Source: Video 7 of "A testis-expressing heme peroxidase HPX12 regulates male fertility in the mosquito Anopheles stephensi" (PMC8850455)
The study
The authors inject double-stranded RNA against HPX12, an antioxidant-family enzyme, into 1-2-day-old adult males (control: dsRNA against bacterial LacZ) and examine the male reproductive organ (testis, seminal vesicles, accessory glands), the sperm and fertility.

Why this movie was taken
The text does not describe this file. It probably belongs to the live-sperm recordings, in which a freshly dissected male reproductive organ is gently pressed under a coverslip until it ruptures and releases live sperm into saline. A spermatheca (female sperm store) from a mated female, cracked the same way, cannot be excluded. Whether the animal is control or HPX12 knockdown is not stated. It appears to be one unstained transmitted-light view with black side bars; no marker is described and colours report nothing. The motility recordings used a 40x objective. No scale bar or clock; frame interval unknown, many frames are repeats.

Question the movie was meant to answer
Probably, do the sperm released from the dissected tissue move, and how?

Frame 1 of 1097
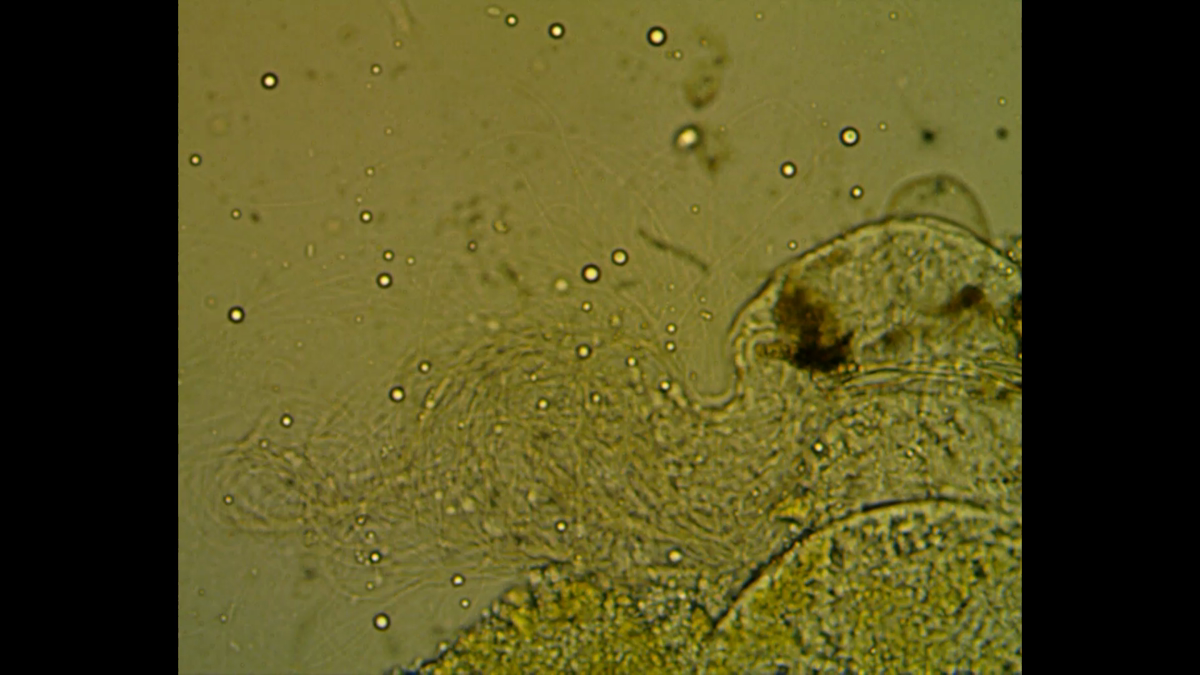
The organ, probably a male reproductive tract, has already burst, and its sperm lie in the saline as a dense mass of fine filaments. The mass is continuous with a gap in the tissue beside the pigmented lobe, and its outer edge frays into single, hair-thin tails. Mosquito sperm are very long, thin cells, mostly flagellum, with an axoneme running alongside mitochondrial derivatives. In the intact male, testes make them, seminal vesicles store them packed together, and accessory glands add secretions at ejaculation. The coarse, granular lobes next to the spill are probably accessory gland, full of secretory material, and the membrane-bound lobe with dark pigment may be part of the testis or vesicle wall; the view does not settle this, and a cracked spermatheca remains possible.

Within the mass, the filaments run side by side in curved swirls, with a smaller coil at the far tip, so neighbouring sperm are still aligned, perhaps by their earlier packing, by outflow or by beating together. A still cannot show which, or whether sperm are still leaving the organ. The movie tests whether these flagella beat once released. Losing HPX12 could plausibly expose sperm to oxidative damage, but this animal's treatment is unknown.

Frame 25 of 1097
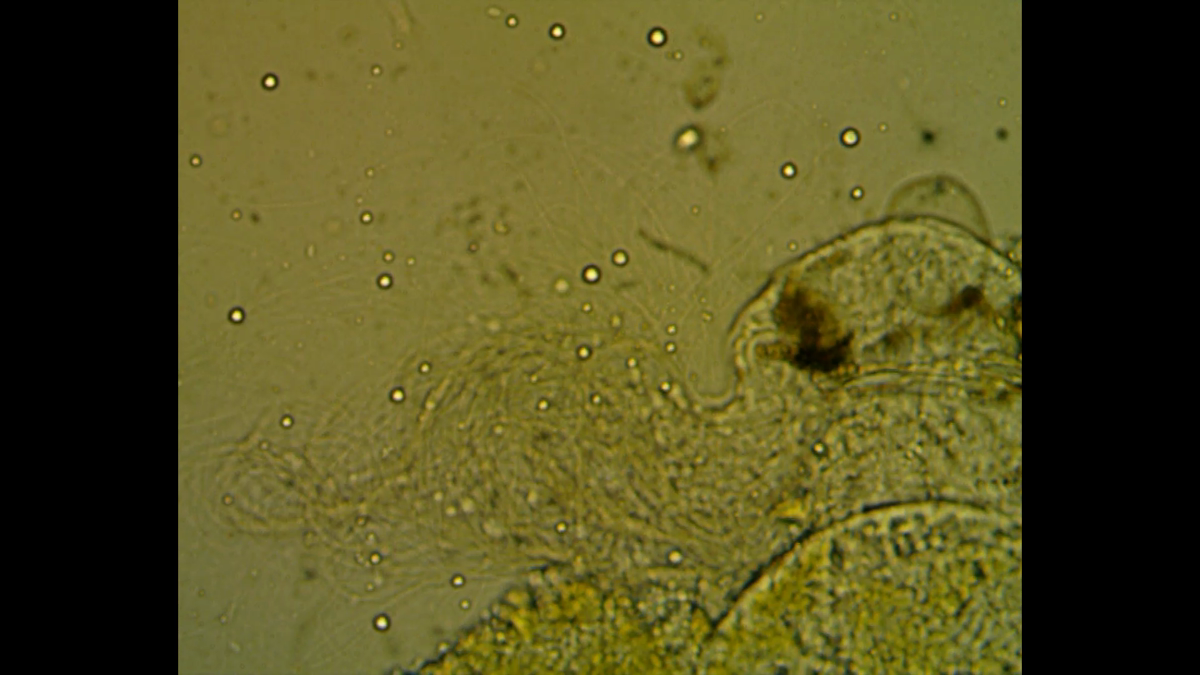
The sperm mass holds its place over this interval, so bulk outflow from the ruptured organ has stopped or is too slow to see. The broad swirl, the small coil at its far tip and the frayed border keep their shapes, and oil-like droplets in and around the mass stay put apart from a tiny shift shared with the tissue. A strong current, or vigorous coordinated swimming, would probably have carried some of those droplets along or reshaped the swirl.

This does not show that the sperm are immotile. Long flagella tangled with their neighbours can bend locally without travelling, and the fine texture inside the mass differs only slightly, within what video compression could produce. With the frame interval unknown and many frames repeated, the span may also be too short to reveal slow beating.

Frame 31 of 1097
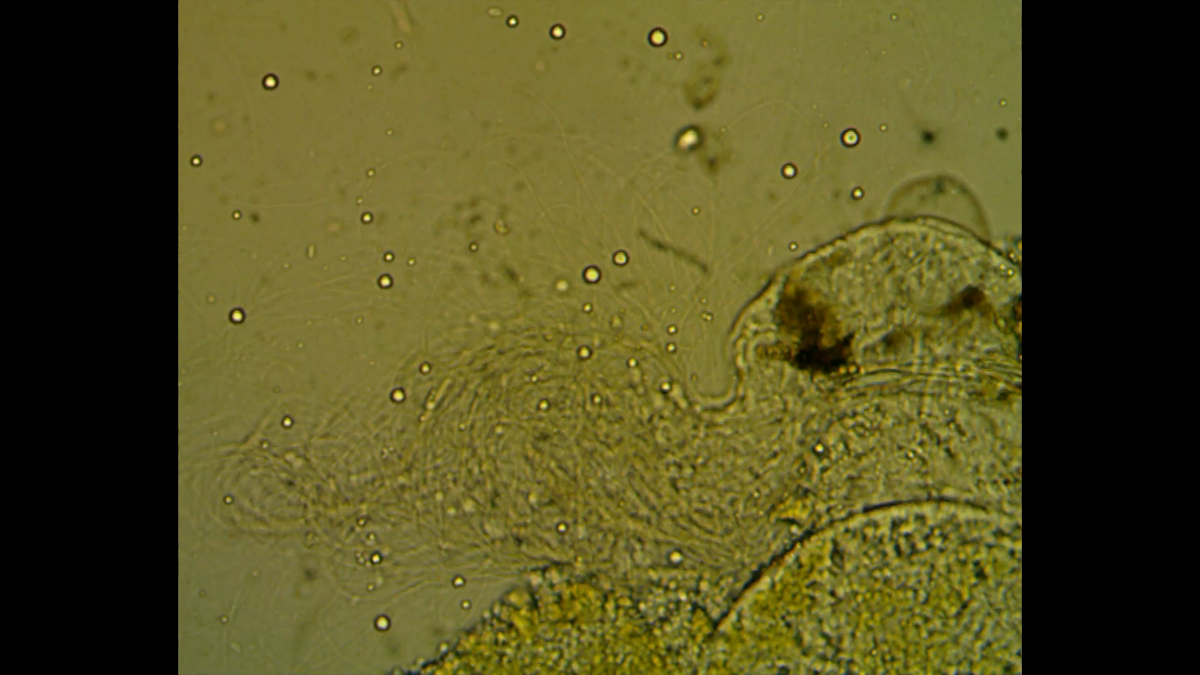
The spilled sperm show no net movement over these few frames: the swirl, the coil at its tip and the droplets among the tails keep their places, and the tissue edge beside the pigmented lobe has not widened or retracted. The fine grain does look crisper, but it sharpens equally in the granular lobe, which cannot beat, so this is a video refresh rather than flagellar activity.

The clearer view does show single tails fanning into the saline in long, smooth arcs, while the bases of many are lost in the mass. Sperm held this way could probably wave only their free ends, so beating should be easiest to detect in that fringe. No fringe tail can be followed confidently into a new bend here, and with the real time elapsed unknown, motility remains unresolved.

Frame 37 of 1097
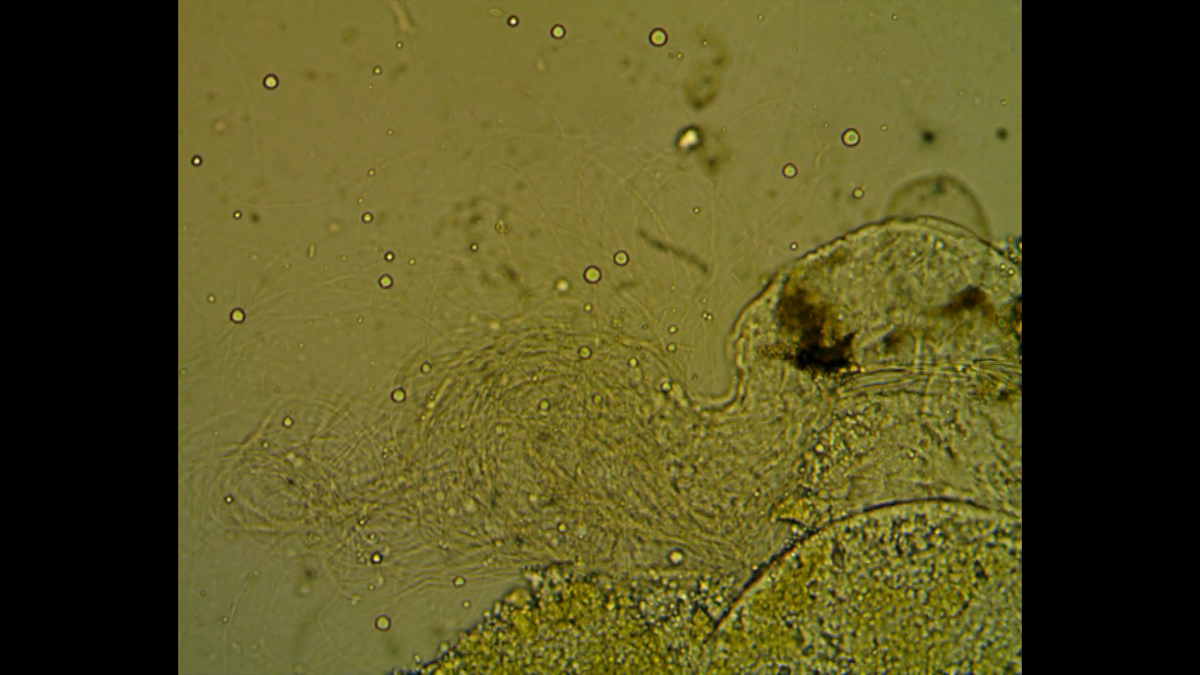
The sperm again show no net movement: the swirl, the coil at its tip and the droplets among the tails hold their positions. The texture of sperm, droplets and gland changes together in a single step, which fits refocusing to another depth rather than a sudden burst of beating.

The new plane does show how the spilled sperm are arranged. Their tails lie in nested, nearly parallel arcs around the swirl and loop around the smaller coil, so the mass is probably several layers deep, with neighbouring cells still aligned. Long flagella packed this way would probably hinder one another's swimming, even if each can beat.

A strip of fine granules now stands out inside the tissue beside the sperm, running from below the pigmented patch toward the curved wall of the granular lobe. It could be torn epithelium or secretory material, but nothing shows it flowing out with the sperm. Motility remains unresolved.

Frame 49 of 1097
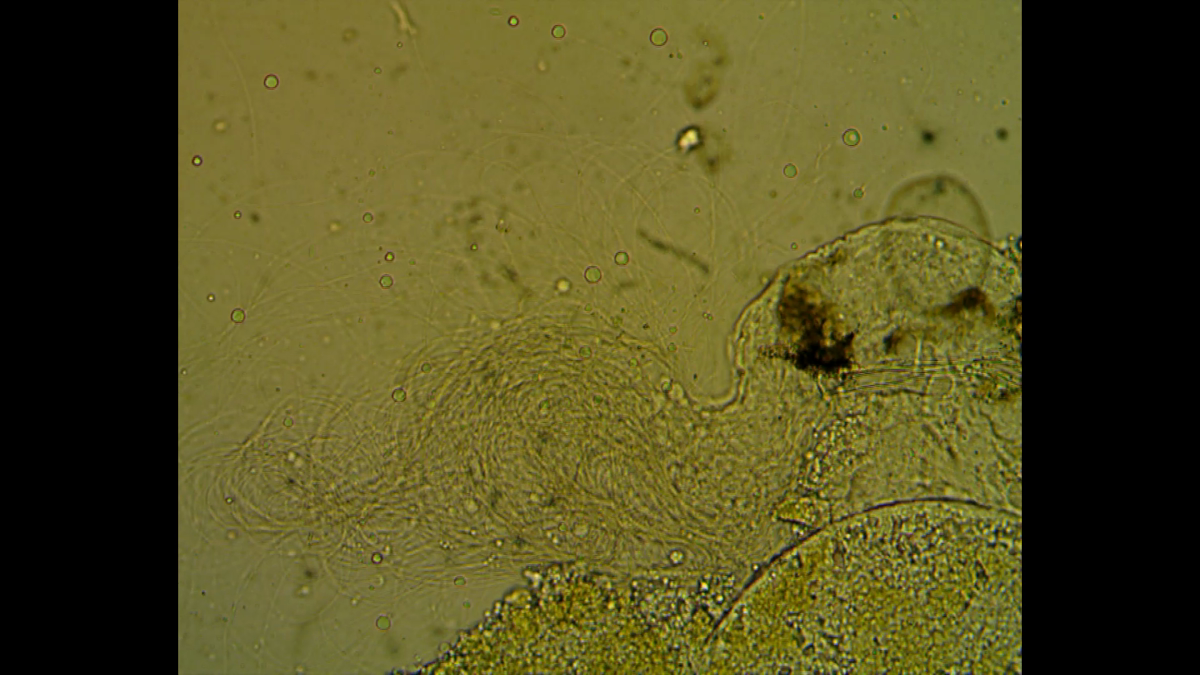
The spilled sperm still make no net progress: the broad swirl, the smaller coil and the droplets lying among the tails keep their places, and the tissue gap does not widen. The pattern inside the swirl does change, but in the last step of this interval, when droplet rims fade and the gland grain changes too, so a new focal depth explains it better than flagella bending.

At this depth the sperm form tight, nested whorls, with tails curving around more than one centre. This supports a layered mass whose cells run in different directions at different levels. Such order could be left from storage, or arise as long filaments coil while being squeezed through a narrow opening; it does not require beating.

More single tails also appear as long arcs in the saline, so sperm extend well beyond the dense mass. None can be followed through a bend, so motility stays unresolved.

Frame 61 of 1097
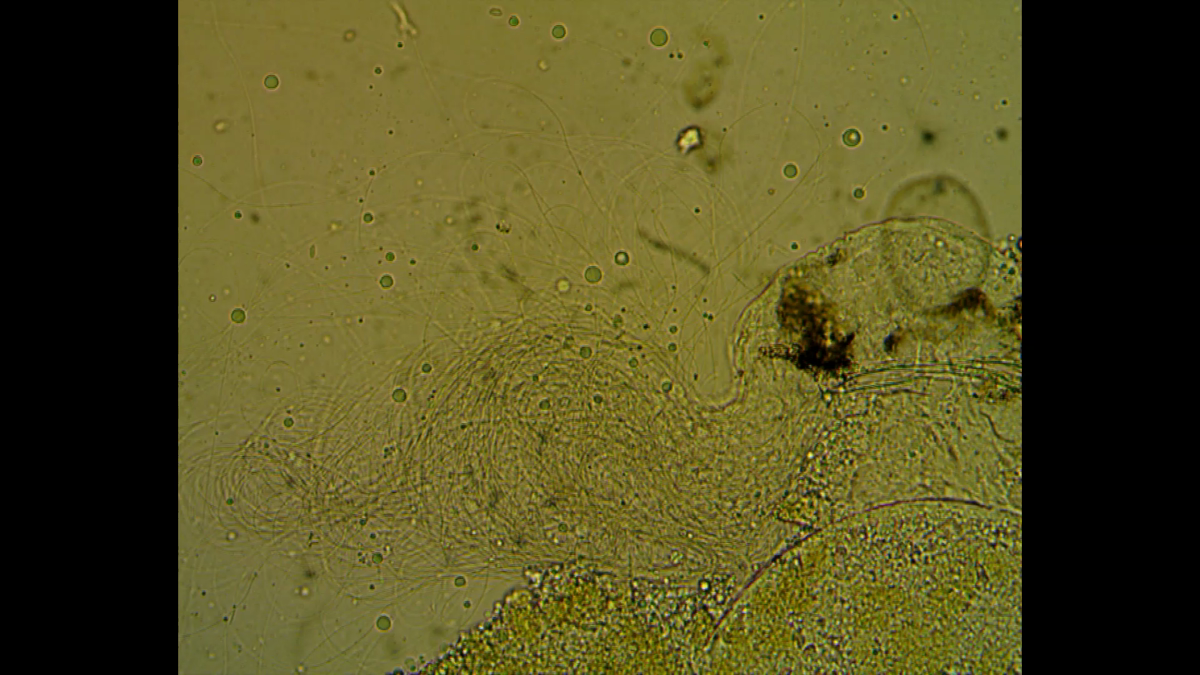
The sperm still make no net progress; what this interval adds is a view of how far individual cells have spread. The swirl, the smaller coil and the tissue gap keep their places until the last step, when tails, droplets and gland grain all change together. That is another refocus, and it explains why the tight whorls seen earlier now give way to crossing filaments: a different layer of the mass, not sperm uncoiling.

At this depth many single sperm lie well out in the saline as long, smooth arcs and open loops. Their tails come into focus along with many small droplets, so these cells probably lie in a thin layer, perhaps against the glass, where they could stick. They carry few tight, regular bends, but beating cannot be judged from one moment in a new plane. These separate cells, less hemmed in by neighbours, are now the best test of motility, which remains unresolved.

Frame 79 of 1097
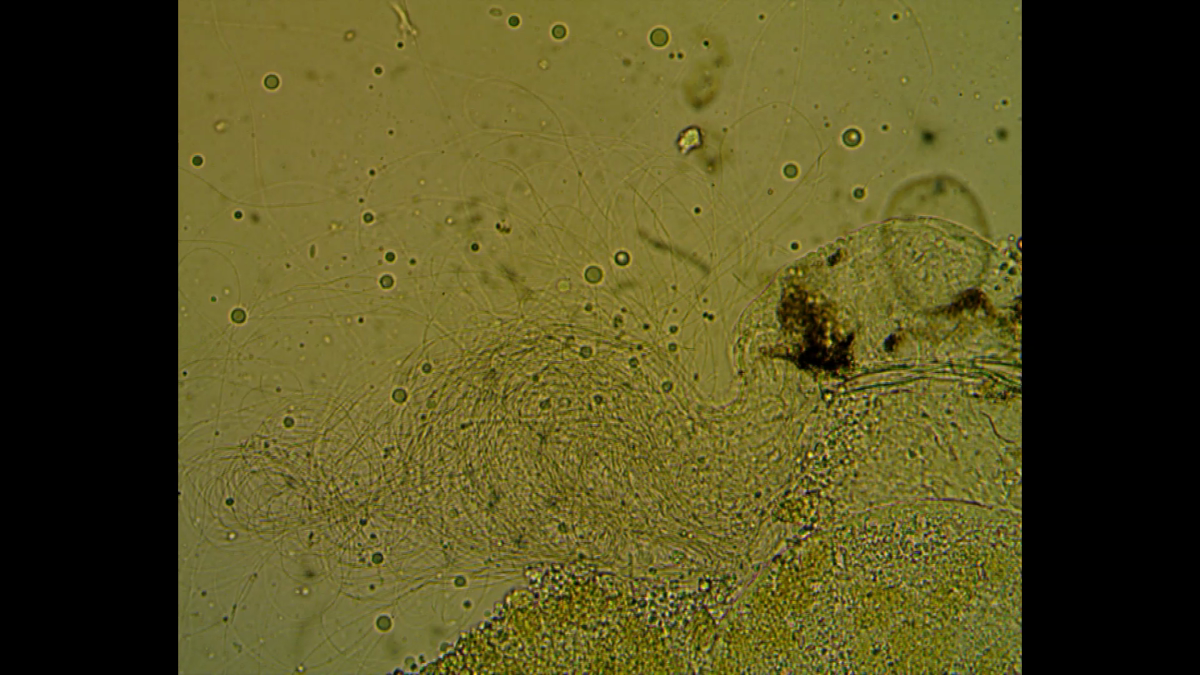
The spilled sperm still do not travel over this short interval, and this applies to some separate cells as well as to the tangled mass. Several long arcs and open loops in the saline keep nearly the same course from start to end, including a thin loop out beyond the pigmented lobe that runs to a short dark sliver. (The broad, blurred oval overlapping the lobe is dirt in the optics, not a cell.) A freely swimming sperm that left its track would probably have shifted, but a long even filament sliding lengthwise along itself, or one that beat and returned to the same shape between views, would be missed, and the real time elapsed is unknown.

The focal depth drifts again, this time in stages: the granular lobe's wall fades while droplet rims darken. The sharper crossing tails in the swirl and the looser-looking small coil are therefore probably another layer of sperm, not uncoiling cells. A few extra arcs at the fringe could be explained the same way. The granular strip at the opening stays in place, so no renewed outflow is visible.

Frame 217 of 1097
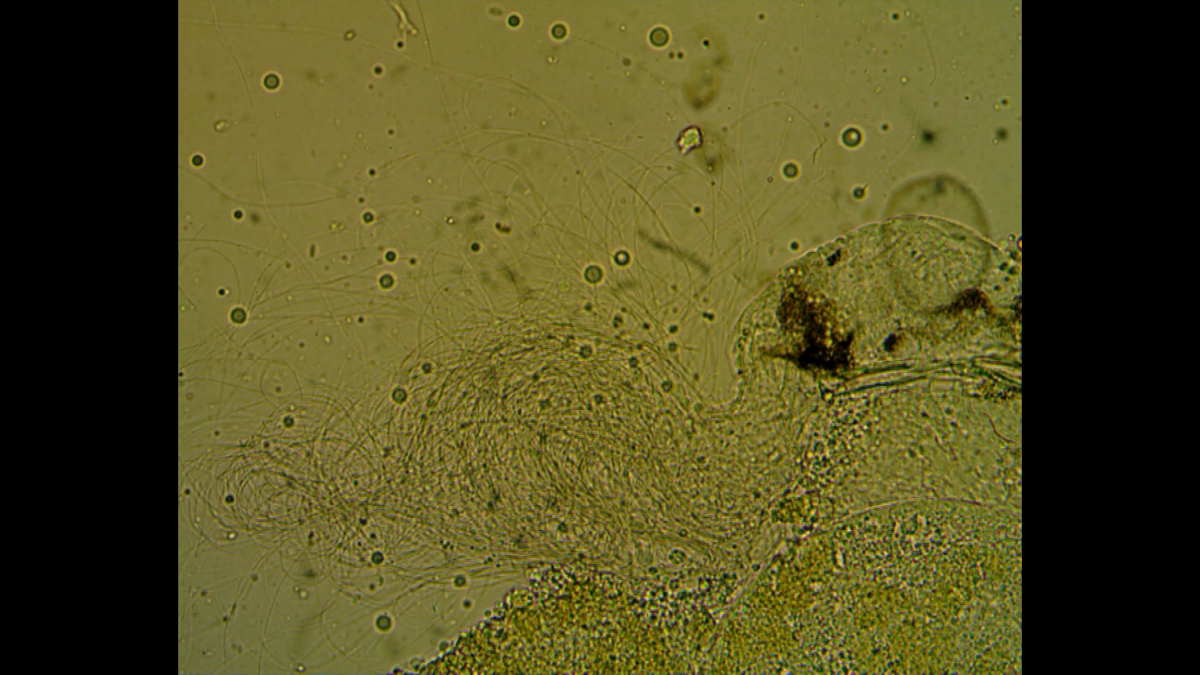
The spilled sperm do not travel as a mass, but single tails at its fringe now move. Once the focus has settled, several long filaments between the lobe and the crown of the swirl, and others near the far coil, shift sideways by one to several of their own widths, while the pigmented lobe, the granular strip and the large droplets stay fixed. One thin tail in the open saline wanders to and fro rather than going one way. The thin loop beyond the lobe keeps its general course, but the short dark sliver at its end swings like a hinge late in the interval, so that part at least is not stuck to the glass.

Sideways wandering fits flagella that are held in the mass by one end and free at the other. Axonemal bending could drive it, but thermal bending of so thin a filament or weak stirring of the saline could too: small particles near the far coil also shift by similar amounts. No regular wave can be followed along a flagellum, so the motion is real but not shown to be active. The opening and its granular strip hold steady, with no visible renewed outflow.

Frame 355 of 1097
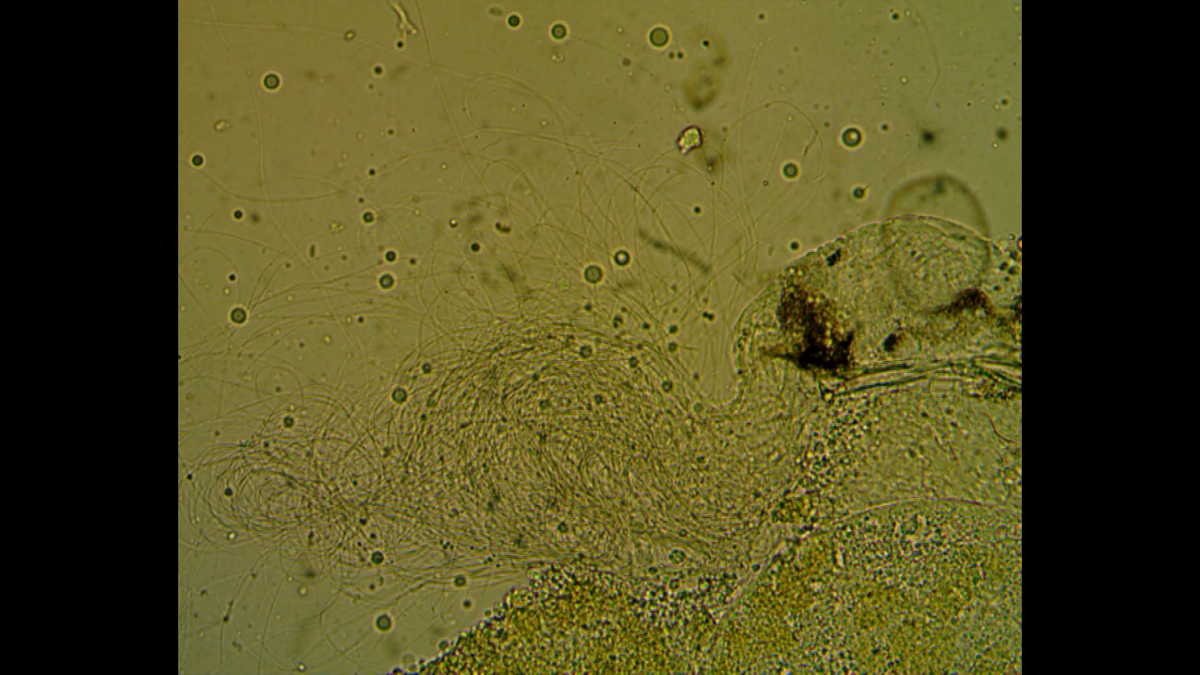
Free sperm tails keep swaying at the edge of a mass that itself stays in place. Several fringe filaments shift by a few of their own widths and then come back, and on the side of the small coil a number of tails take new courses; one long arc that reaches out to a droplet there jumps sideways within a single step and then holds its new line. The lobe, the granular strip and the large droplets do not move and the focus is constant, so these are changes in the tails.

A jump followed by rest looks like a snagged filament coming free, whereas the wandering tails could be bending actively or be jostled by heat. Small particles do not settle the matter: the droplet caught in the coil shifts several of its own radii outward, while a particle beside the fan of tails moves the opposite way, back toward the mass. Opposite directions argue against one steady stream. Most arcs and the body of the swirl keep their general form, so many sperm are probably held fast or quiescent, but the fringe as a whole is not still, and no travelling flagellar wave is visible.

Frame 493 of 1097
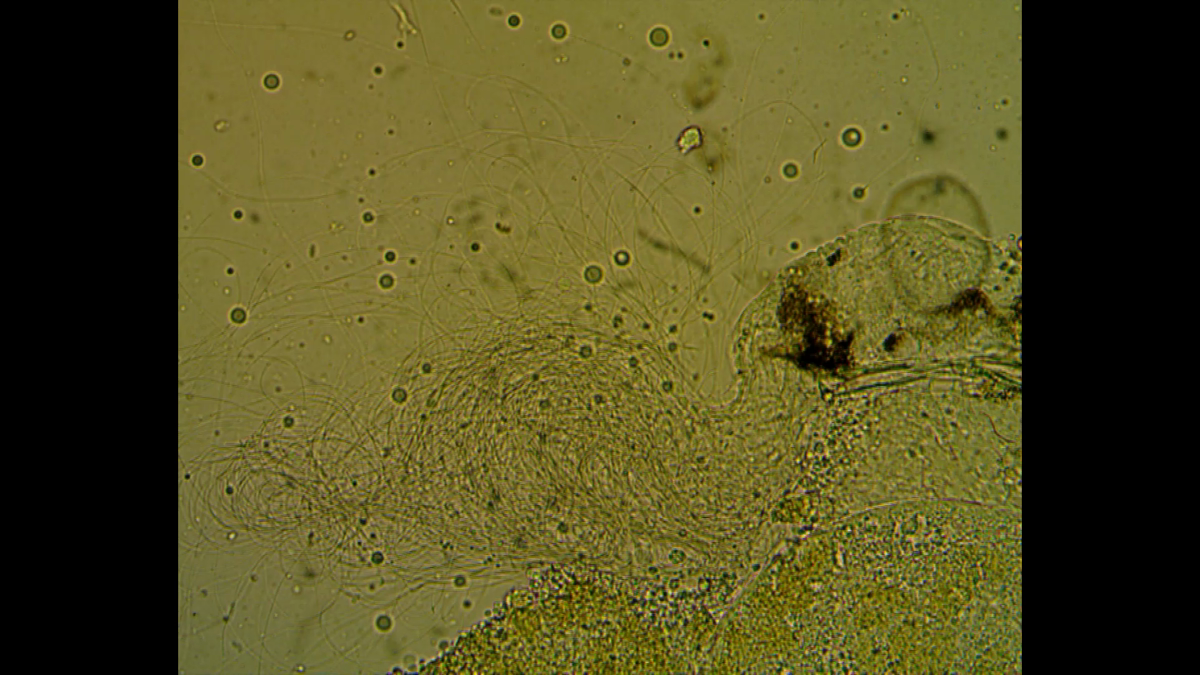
One sperm swims out of the mass. From about frame 379 a short, thick, dark segment emerges at the crown of the swirl, between the swirl and the open saline, and moves steadily outward, lengthwise, with a long thin tail drawn out behind it. By the end it has covered roughly ten times its own length, nearly a third of the width of the view, and is leaving the field. The segment is probably the sperm head: in another mosquito, Aedes aegypti, the head is a nucleus-filled stretch of about 38 µm on a cell of about 335 µm (PMC12217529). It briefly turns pale as it goes, as an object would on changing depth.

Its advance neither fades like elastic recoil nor is shared by the droplets and small particles close to its path, so a current is an unlikely cause and flagellar propulsion the likeliest. A push from tails still caught in the mass cannot be excluded, and no wave is resolved along the tail; in Culex, where the beat is known, a small, short wave rides on a larger one (PMC9934393), and the small one could be too fine to see here.

Above the notch between coil and swirl, a single tail stays looped throughout, with one limb wavering. Most other sperm keep their places, so this cell is an exception in a largely quiescent or entangled population.

